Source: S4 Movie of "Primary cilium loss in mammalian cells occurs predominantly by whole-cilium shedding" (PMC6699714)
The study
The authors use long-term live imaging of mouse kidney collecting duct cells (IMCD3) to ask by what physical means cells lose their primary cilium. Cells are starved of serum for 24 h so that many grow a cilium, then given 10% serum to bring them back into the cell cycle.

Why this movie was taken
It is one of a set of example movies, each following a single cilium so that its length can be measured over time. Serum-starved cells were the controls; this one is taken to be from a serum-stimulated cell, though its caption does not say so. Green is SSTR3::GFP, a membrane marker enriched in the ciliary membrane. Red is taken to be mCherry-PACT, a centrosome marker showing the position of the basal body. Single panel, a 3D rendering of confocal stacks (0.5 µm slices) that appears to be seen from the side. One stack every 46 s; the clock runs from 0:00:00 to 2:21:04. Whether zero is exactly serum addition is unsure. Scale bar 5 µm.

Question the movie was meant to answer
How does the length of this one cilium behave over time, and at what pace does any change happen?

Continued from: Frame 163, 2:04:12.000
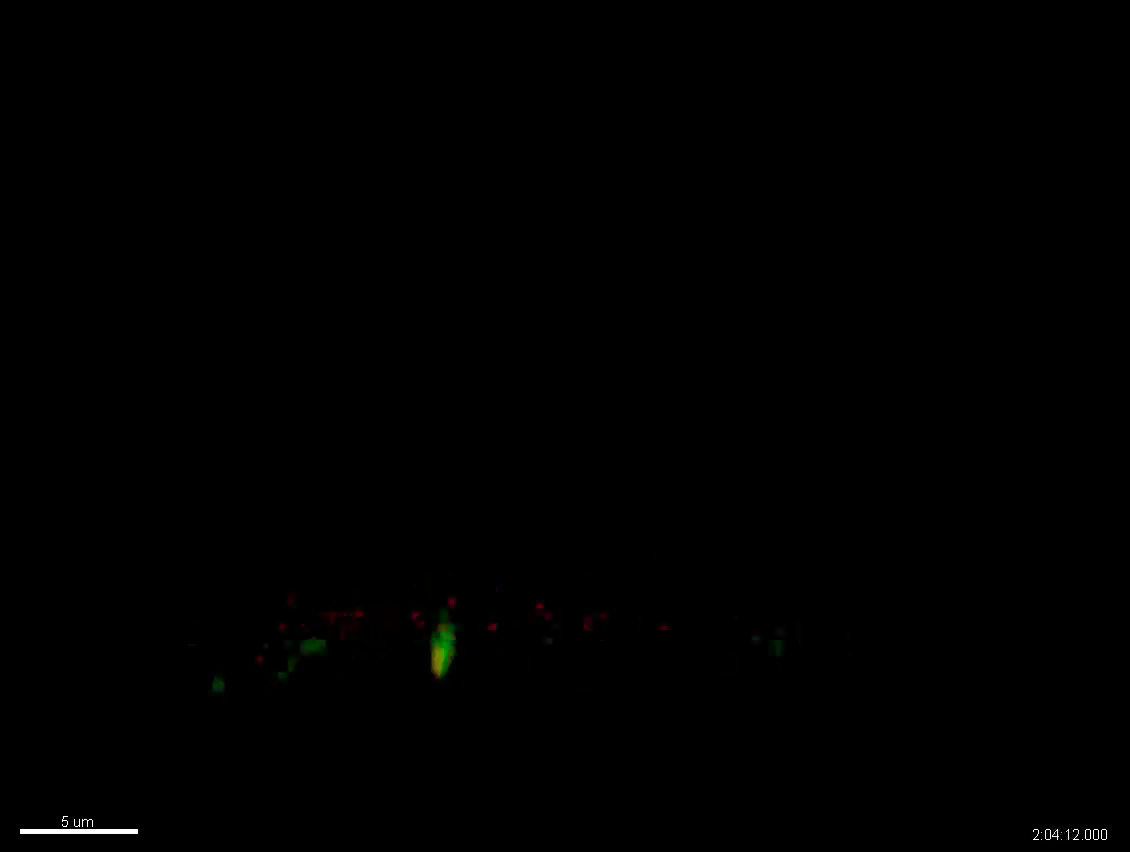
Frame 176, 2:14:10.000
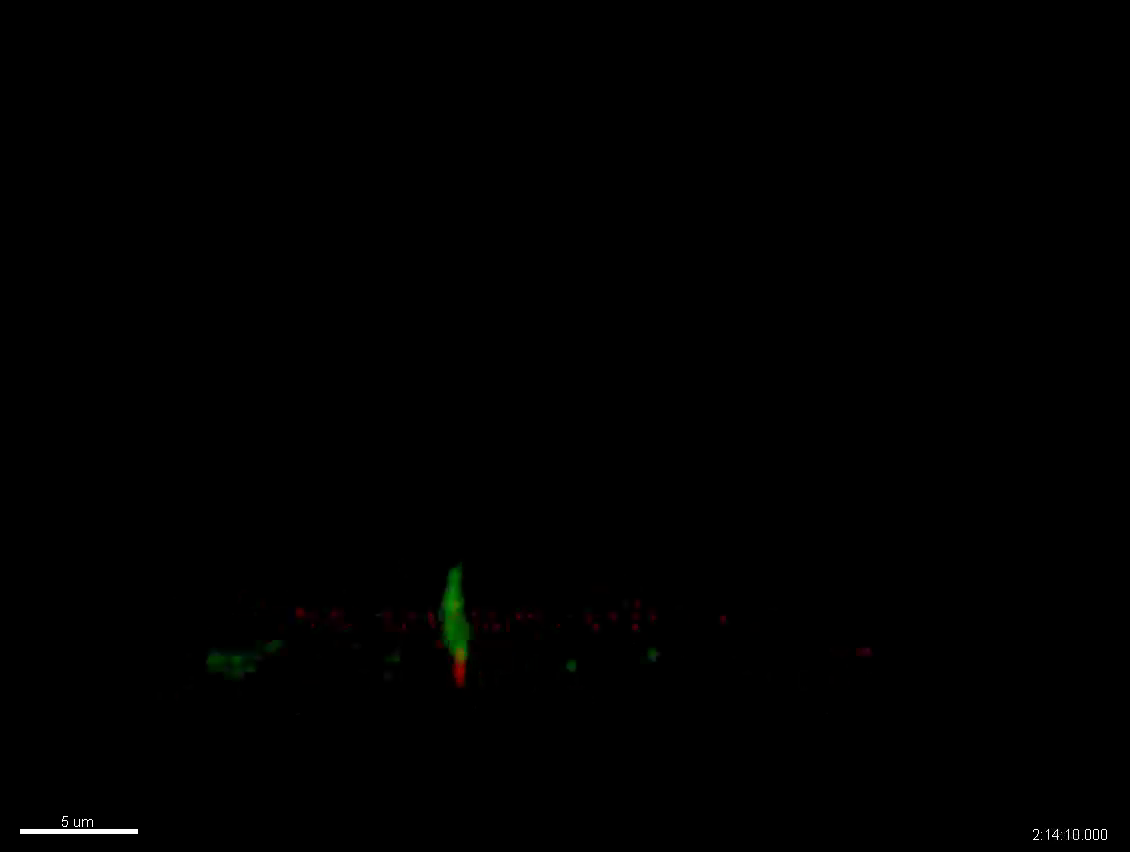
The cell still has about 4 µm of cilium after about six minutes in which the shaft was folded down. From about 2:05 to 2:10:20 the SSTR3-rich membrane formed a compact cluster of side-by-side lobes only about 2 µm tall, close against PACT, stack after stack. It then rose through a kinked posture at 2:11 to stand at about 4–4.5 µm from 2:12 until now. Unfolding explains a gain of 2 µm in 46 seconds better than axoneme regrowth. It lasted longer than the folds near 25, 27 and 77 minutes, but like them it reversed.

The present length matches the roughly 4 µm seen near 100 and 108 minutes, so net loss since then is too small to measure. Axial blur also lengthens an upright shaft, making the true length uncertain. The lobes ended up in one continuous shaft, so no lasting cut formed; probably a flexible axoneme bent and recovered. Whether the long fold strained its base cannot be told from membrane signal.

PACT again lies below the shaft's foot, which favors tilt as the reason it overlapped the shaft at 124 minutes, and supports continued anchorage rather than withdrawal.

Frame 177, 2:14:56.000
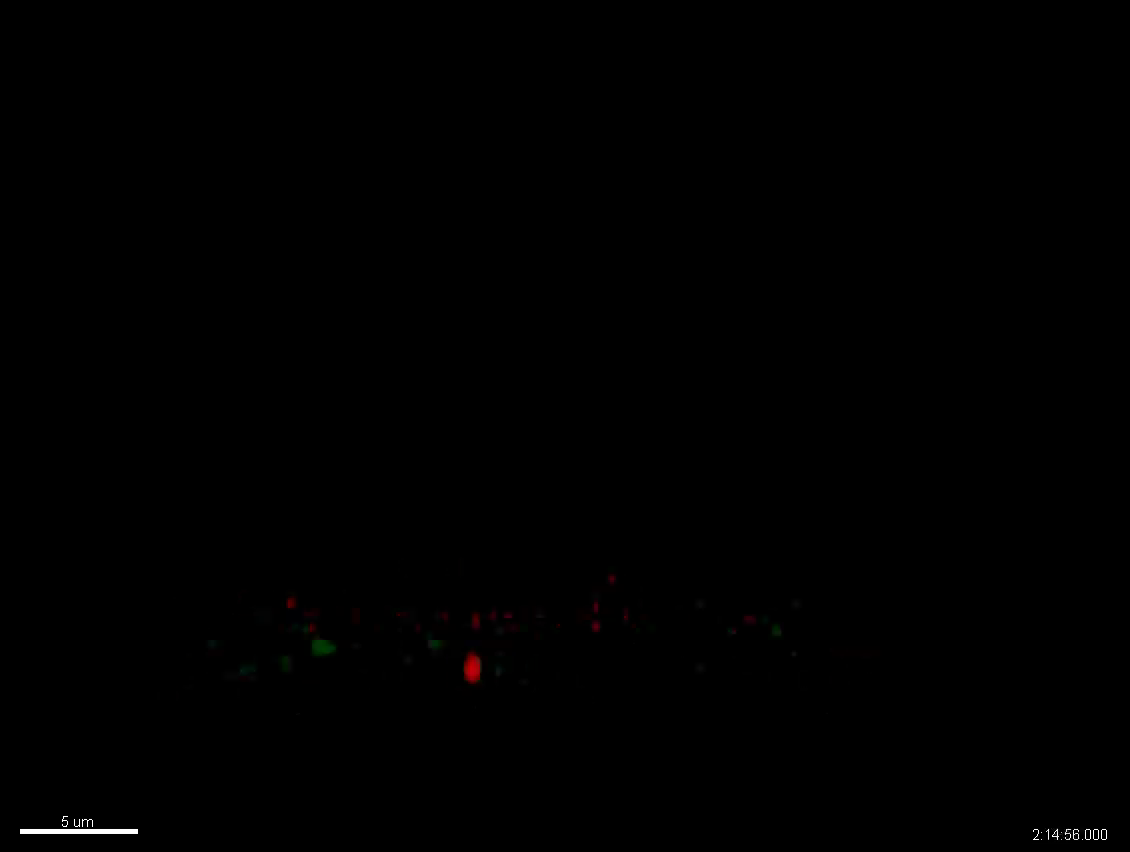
The cell has apparently lost its whole remaining cilium within 46 seconds, after two hours of slow, partial shortening. The SSTR3-rich shaft stood about 4 µm tall over its basal body. Now none of it remains, even as a stub, while the PACT spot persists in nearly the same place.

Losing 4 µm in one interval means more than 5 µm/min, roughly a hundred times the earlier net pace and probably too fast for tip depolymerization. Release of the whole cilium by a cut near its base, leaving the centrosome behind, explains this best. In other systems, severing proteins such as katanin can cut axonemes; nothing here identifies the cutter.

Rapid resorption should spread SSTR3 into nearby membrane, and no bright patch surrounds PACT. Earlier dips always left some shaft, and SSTR3 puncta remain detectable, so focus or bending is less likely. Still, no detached cilium is seen, and its continued absence must confirm the loss.

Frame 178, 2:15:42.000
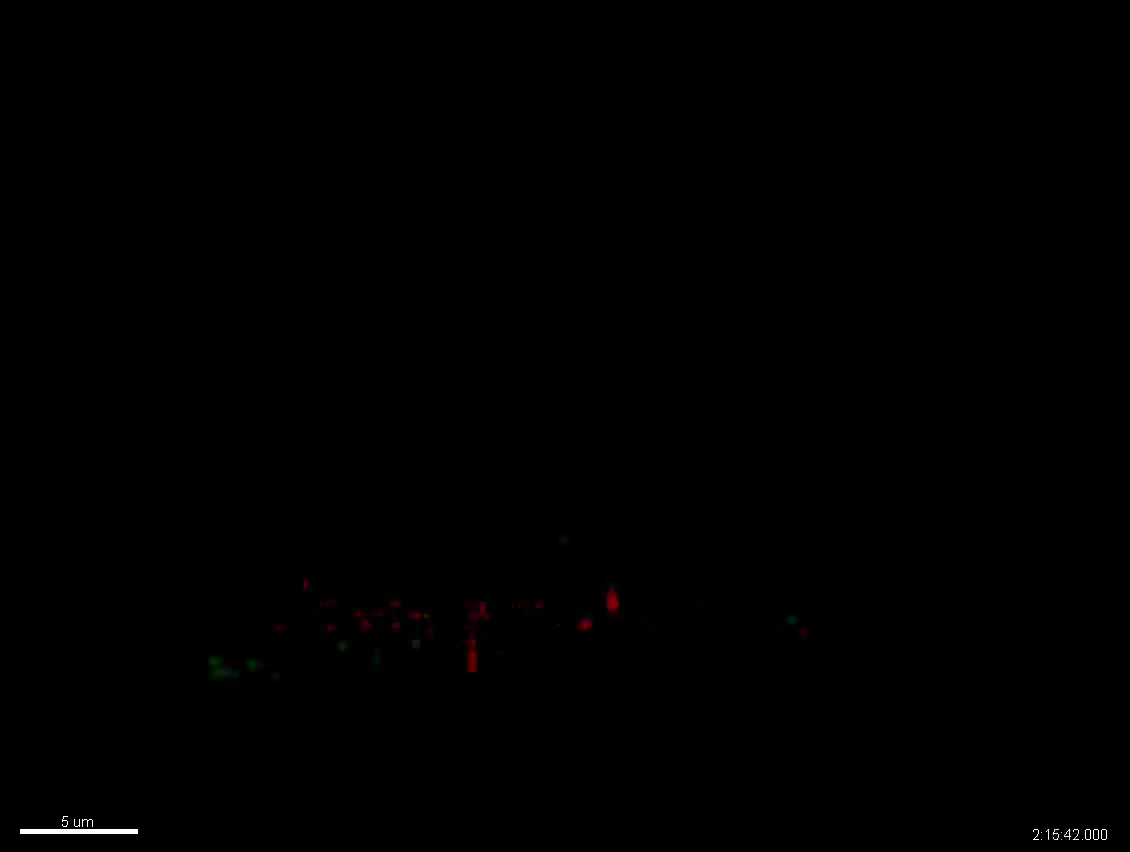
The cell remains without its cilium, so the loss has now lasted two consecutive stacks, longer than a single badly captured one would explain. No SSTR3-rich shaft or stub stands over the PACT spot, which keeps its sideways position and lies within about 1 µm of its earlier height. The basal body has therefore probably stayed in the cell while the axoneme and its membrane left together, as release by a cut near the base predicts.

SSTR3 has not built up around PACT, which again argues against rapid resorption, although receptor diluted into the plasma membrane could be too dim to see. The SSTR3 patch about 10 µm away and the faint speck above the cells are too small or too distant to identify as the released cilium, which probably drifted out of the imaged volume.

PACT bodies 5–6 µm away are brighter, but their cell of origin is unclear, so centriole separation cannot be inferred.

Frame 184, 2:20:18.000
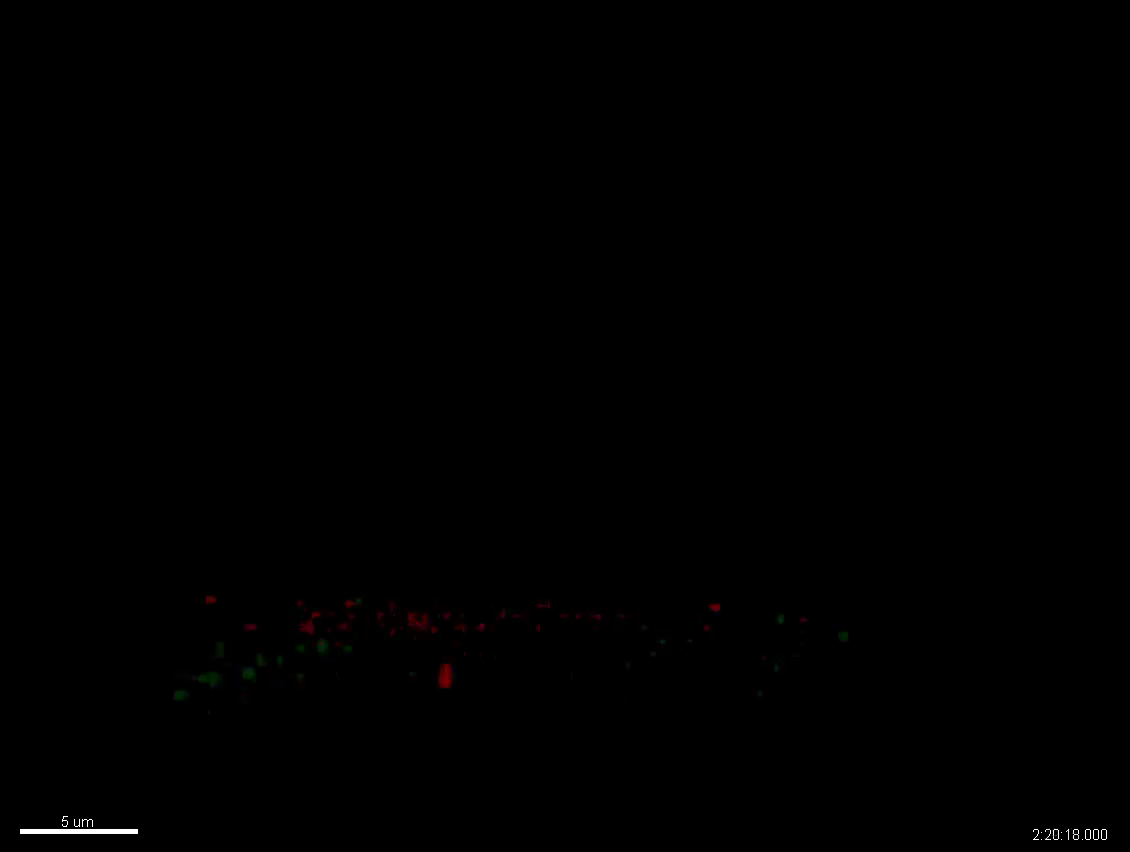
The cell has now gone more than five minutes, eight consecutive stacks, without its cilium, so the abrupt loss at about 2:14–2:15 is well supported. No SSTR3-rich shaft or stub has reappeared over the PACT spot, even around 2:18–2:19:32, when SSTR3 puncta were easiest to see. Every earlier fold or dip kept a bright mass beside PACT and eventually stood up again, so bending or poor capture no longer explains the absence well. The basal body persists, displaced only about 1 µm, as expected if a cut near the base released axoneme and membrane together.

An SSTR3 spot about 0.5 µm across appeared once, about 12 µm above PACT, at 2:18:46. It is much smaller than the 4 µm cilium and came nearly four minutes after the loss, so it is more likely a loose vesicle. The SSTR3 patches roughly 6–12 µm to one side brightened briefly and faded, without any build-up at the base, so they do not indicate resorption. PACT looked paired in one stack and then single again; centriole separation, or progress toward mitosis, remains unproven.

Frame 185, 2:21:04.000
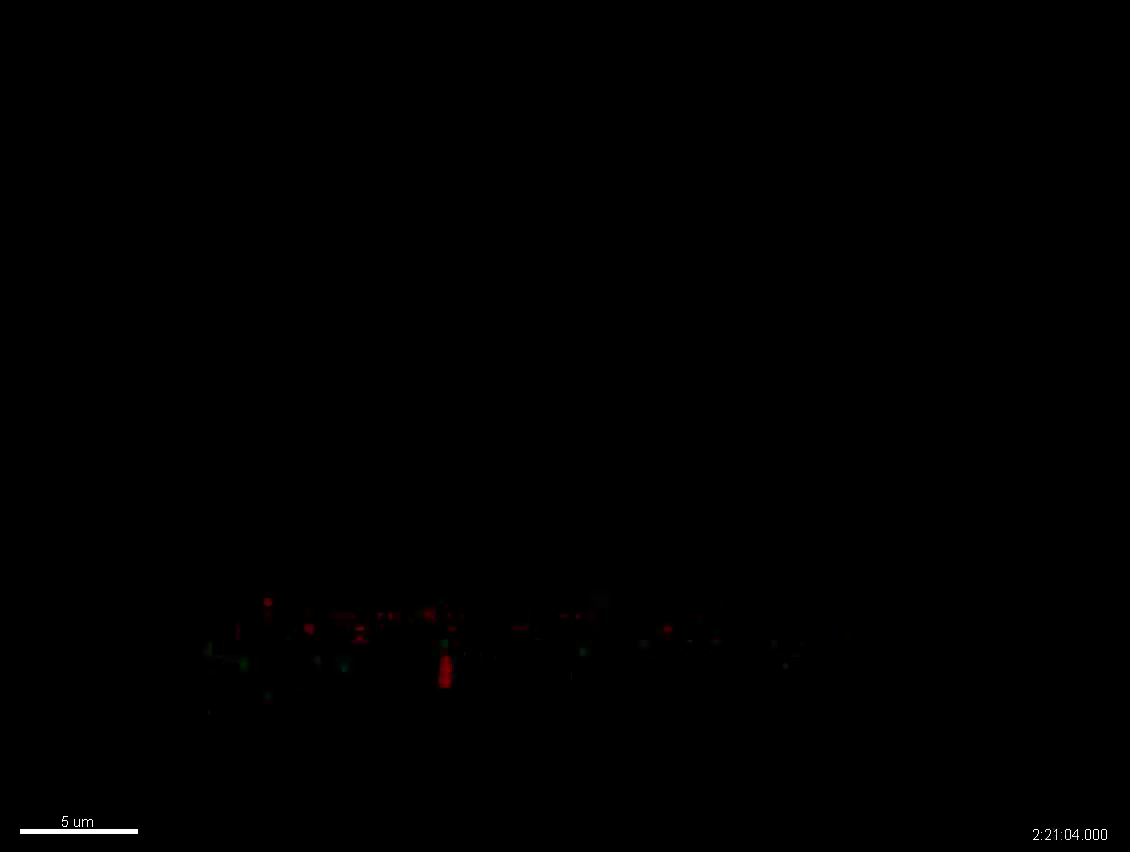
The cell ends the movie without its cilium: no SSTR3-rich shaft has returned over the PACT spot in nine consecutive stacks, about six minutes. The basal body stays in place, and its slightly taller PACT signal is within earlier variation.

A faint SSTR3 speck, about 0.3 µm across, lies roughly 1.5 µm above PACT, and one as small lay about 2 µm above it at 2:19:32. Neither touches PACT or outshines other puncta, so a chance punctum or vesicle is likelier than a remnant stub, and neither shows regrowth or resorbed membrane collecting at the base.

Overall, the cilium shortened from about 9 to 6.5 µm in the first 13 minutes, roughly 0.2 µm/min. It then stayed near 6 µm until about 49 minutes and declined to 4–4.5 µm by 134 minutes, at about 0.02 µm/min, before losing the rest within 46 seconds. Tip disassembly probably explains the partial shortening; release by a cut near the base best explains the end, although no detached cilium was seen. Whether this cell then enters mitosis remains unknown.

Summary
The collecting duct cell's primary cilium is a microtubule axoneme anchored by the basal body and wrapped in SSTR3-rich membrane. Its length reflects a balance between tip assembly and removal. Serum probably tips that balance toward loss, since cells generally give up the cilium before their centrioles serve mitosis.

The cilium began at about 9 µm and swayed passively. It shortened to about 6.5 µm by 13 minutes, stayed near 6 µm until about 49 minutes, measured 5–6 µm around 80 minutes and ended at 4–4.5 µm. It repeatedly folded or leaned until it looked only 2–3 µm long, at 25, 27, 77 and 86 minutes and for over six minutes before 2:10:20, and stood up again each time.

By 2:14:56 the whole shaft was gone, and it stayed gone through nine stacks to 2:21:04 while PACT persisted. Partial tip disassembly, then release by a cut near the base, is the likeliest reading.

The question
The movie answers the question clearly for the final change and partly for the earlier one. Length fell at roughly 0.2 µm/min in the first 13 minutes, hardly at all from 13 to 48 minutes, and at about 0.02 µm/min afterwards. Bending, tilt and fading signal add errors of a micrometre or more, so steps within the slow phase are uncertain. In the same study's starved example, length also swings by a micrometre or two, but its stated net rate is only 0.003 µm/min. Frames 0:00:00, 0:12:16, 1:22:48 and 2:14:10 show the partial shortening.

The remaining 4 µm disappeared between 2:14:10 and 2:14:56, faster than 5 µm/min, and did not return by 2:21:04. That pace favors whole-cilium release over resorption. The mechanism is inferred, because no detached cilium was seen and SSTR3 marks membrane rather than axoneme. In the study's shedding example, released ciliary membrane was visible above the cells in only two stacks, so a released cilium could leave unseen.

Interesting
1. The cilium lay folded near its base for over six minutes, then vanished about four minutes after rising. The base may have been weakening, but confidence is low: shorter folds reversed without loss here, and the starved example also lay nearly flat for about ten minutes and recovered. Faster volumes with axoneme and transition-zone markers across many cells could test whether long folds predict loss.

2. The cilium shortened by half before its abrupt loss, so one cell may use tip disassembly and release in sequence. Chlamydomonas shortens its cilia before division and then severs the axoneme at the transition zone [PMC5068960]. Confidence is moderate for the two paces and low for a causal link. Inhibiting Aurora A or HDAC6, which blocks early serum-induced resorption [PMC4545512], would show whether release still occurs; KIF24 acts later, so its depletion would not test this.

3. SSTR3 particles lay just beyond the tip at about 8–10, 15 and 28 minutes. They could be ectosomes or swaying tip membrane. Normally SSTR3 is retrieved into the cell, and it leaves in ectosomes when retrieval fails [PMC9438925], so shedding need not be expected here. Confidence is low, since none was followed leaving. Faster imaging with an axoneme marker, plus actin inhibition, could distinguish these.

